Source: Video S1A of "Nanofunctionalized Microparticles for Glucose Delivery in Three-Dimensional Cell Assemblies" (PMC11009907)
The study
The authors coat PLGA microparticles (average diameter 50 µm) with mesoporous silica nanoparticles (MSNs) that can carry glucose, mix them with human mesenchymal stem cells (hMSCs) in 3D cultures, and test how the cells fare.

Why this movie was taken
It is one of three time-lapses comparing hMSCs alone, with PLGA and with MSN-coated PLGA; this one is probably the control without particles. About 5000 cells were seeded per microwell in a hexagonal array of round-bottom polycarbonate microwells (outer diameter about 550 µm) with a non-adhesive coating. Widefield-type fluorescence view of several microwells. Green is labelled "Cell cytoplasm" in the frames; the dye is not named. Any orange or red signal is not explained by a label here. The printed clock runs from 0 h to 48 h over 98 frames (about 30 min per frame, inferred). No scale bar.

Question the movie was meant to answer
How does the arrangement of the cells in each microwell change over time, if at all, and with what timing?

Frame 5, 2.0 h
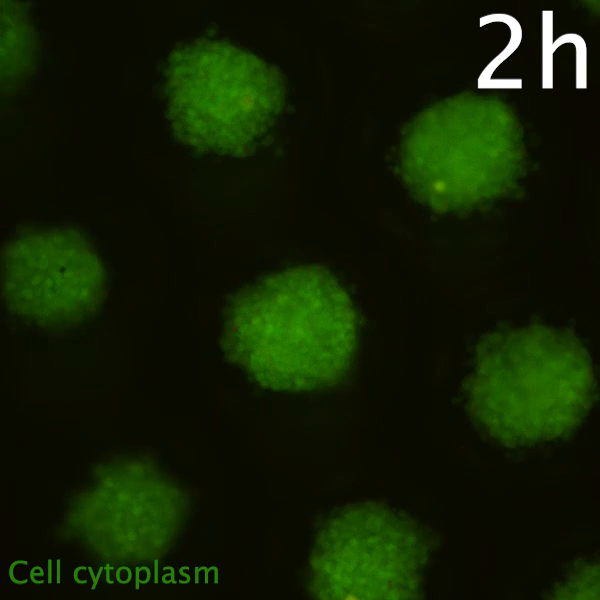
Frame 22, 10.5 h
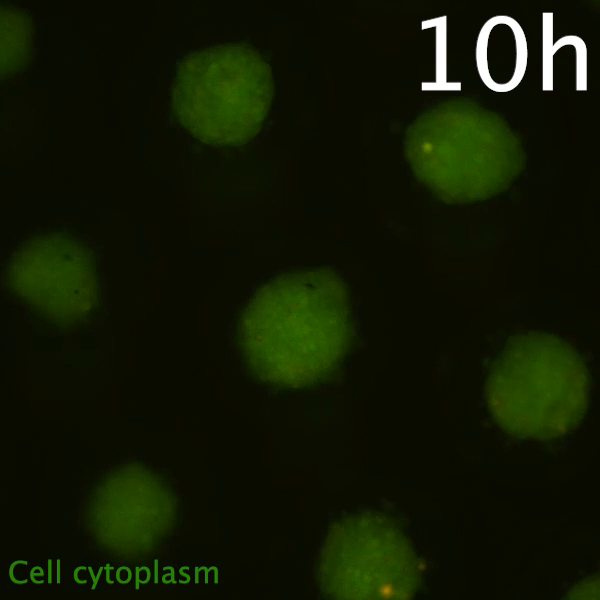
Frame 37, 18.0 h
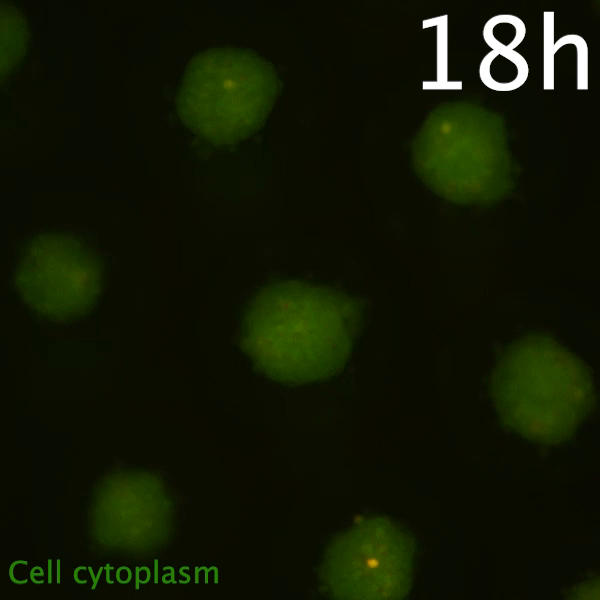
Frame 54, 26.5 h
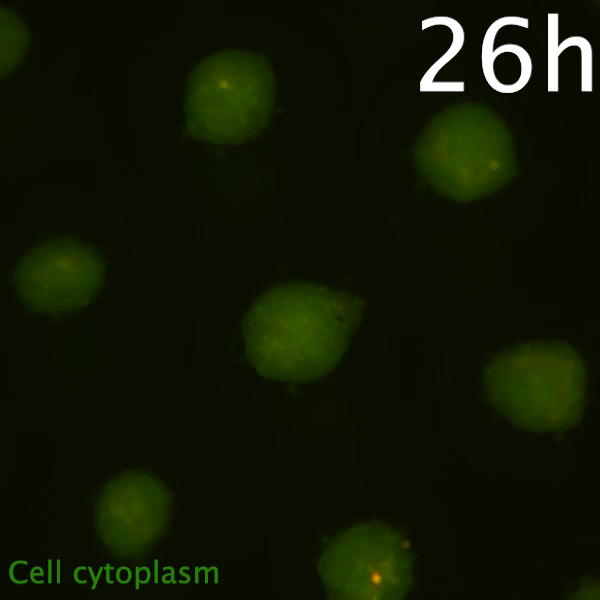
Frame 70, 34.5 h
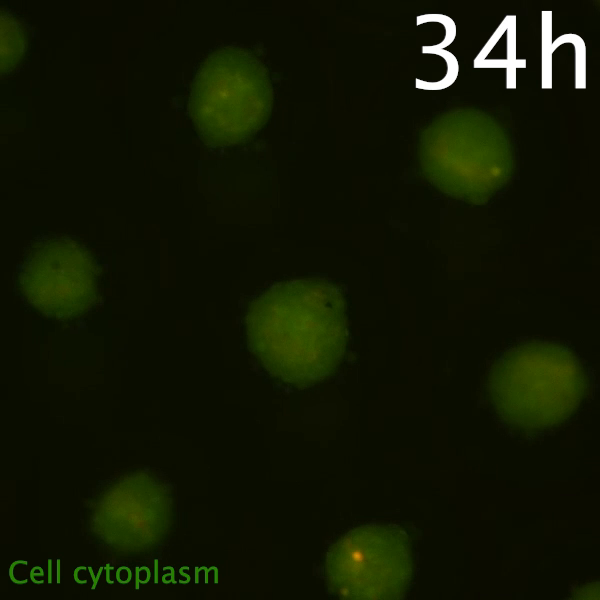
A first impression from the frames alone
A pointed tail emerges from an already smooth body, then is resorbed. The central body looks nearly round at 2.5-6.5 h. A dark spot appears near its rim by 8 h, a shoulder by 10.5 h, a point by 13.5-18 h and a distinct tail at 20.5-21.5 h, still present at 24.5-27 h. It is a broad shoulder by about 31 h. Passive surface tension should only remove such projections. Late growth therefore suggests active outward movement, expulsion of a poorly adherent or dying group through a weak site, or an uneven body whose lobe was previously hidden beneath it. The dark spot precedes the tail and stays at its base, which makes a mechanically weak or non-cohesive site plausible. The movie has no depth information, so unmasking by rolling remains the main alternative.

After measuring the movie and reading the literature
Stem-cell ball's "tail" rolls into view, then shrinks
In one tumbling ball of stem cells a pointed tail seems to sprout, but it most likely belongs to a dimmer lobe that rolled into view at about 8 hours, stood out more as the rest of the ball shrank, and was then smoothed away.

What could not be tested comes first: the movie has no depth, so the lobe's true size before and during rolling is unknown, and there is no marker for cell death or force, so no mechanism is tested. Everything below concerns 1 of 18 tracked spheroids.

Human mesenchymal stem cells settle into a round-bottomed well and pull together into a ball. In the central well the first reader saw a pointed tail grow from a smooth body and later vanish, and suggested active outward movement or expulsion at a weak site marked by a dark spot.

The tail is real: tip/radius reaches 1.57, against at most 1.41 in the other 17 spheroids. Its loss is real too. Between about 22 and 35 h the tip retreats from 73 to 60 px while the spot stays in view and the ball hardly turns.

Its birth is different. These balls roll. The central one turns by a median of 22° per half hour until about 20 h, and neighbours turn largely independently. The spot and the clear lobe come into view together between frames 16 and 17, where the surface pattern matches least (0.29; a few other frames are nearly as low). A shoulder was already there an hour or so earlier, so the spot does not come first. Rolling can do this: in the top-left well a spike appears for a single frame as that ball turns.

The tip then stands still for eleven hours (69.6, 67.6, 68.6 px) while the other rims draw inward, so the tail becomes conspicuous because the rest shrinks.

Against this reading: at frames 39-43 the tip steps out by about 10%, and the spot-tip distance rises from 21 to 33 px. The spot's own distance from the centre barely changes, so tilt alone does not easily explain the step. It comes with large turning and is small at the brightest contour, but some real lengthening is possible.

The spot does not predict a tail: another well has a spot without one.

My reading, at about 68%, is that an existing lobe was rolled into profile, left standing while the body compacted, and finally rounded in. That it was looser is inferred from dimness. The source paper reports compaction but, in the passages and Figures 4, 6 and 7, not this lobe or rolling. The nearest opened paper, PMC12522083, reports continued compaction of hMSC spheroids to 96 h. What remains is one example of ordinary rounding, with a caution that outlines of rolling spheroids can mimic growth.

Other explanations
1. Real outward extension, active or squeezed out by contraction (about 18%, at least at f39-43). For: the +10% step, the spot-tip distance rising from 21 to 33 px, the near-constant spot r/R, tip slope +0.39±0.12 px/h. Against: no advance over the preceding 11 h; sector area never exceeds its f17-24 value; little step at the brightest contour; large turning around the step.
2. Expulsion of dying or poorly adherent cells through a weak site (about 4%). For: dark spot near the base, dim lobe, small loose cell or debris at the tip. Against: nothing larger is shed, the lobe is taken back in, and spots occur without tails. Untested: cell death.
3. Rolling alone, lobe constant throughout (about 8%). For: pop-in at f17, the control spike. Against: loss at f46-71 with little rotation and the spot in view.
4. Display, bleaching or threshold artefact (<2%). The lobe is seen by eye and at three thresholds scaled to each frame.

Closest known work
Nearest: PMC12522083 (opened by passages; hMSC spheroids in thermoformed microwells): form by 24 h and compact further to 96 h. Same system and late compaction; no lobe or rolling in the passages read.
PMC6023212 (opened by passages): area and circularity of about 720 aggregates in microwells over 16 h; rounding with time. No single-lobe history seen.
PMC13768457 (opened by passages): peripheral aggregates on 9/29 MDA-MB-231 spheroids compact, origin undetermined. Tumour cells in matrix, followed by invasion.
PMC7387529 (opened by passages): mesenchymal spheroid fusion departs from the liquid-drop model. Two pre-made spheroids.
PMC6308197 (opened by passages): rod microtissues contract over 24 h.
PMC4426301 (hMSC aggregate compaction and fusion) could not be opened.
Left as new: only the single-spheroid history, with rolling making a lobe seem to sprout.

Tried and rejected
Stage shaking or common flow: pair correlations of rotation between six wells are weak. Dark spot as predictor of a tail: fails in the left well. Loose single cells faking the whole tip: mask opening lowers the tip only a few px, tail remains. Single-threshold effect: three thresholds used. First polar script failed and first three-movie run stopped early; rerun in a check. No scale was used; lengths are in pixels.

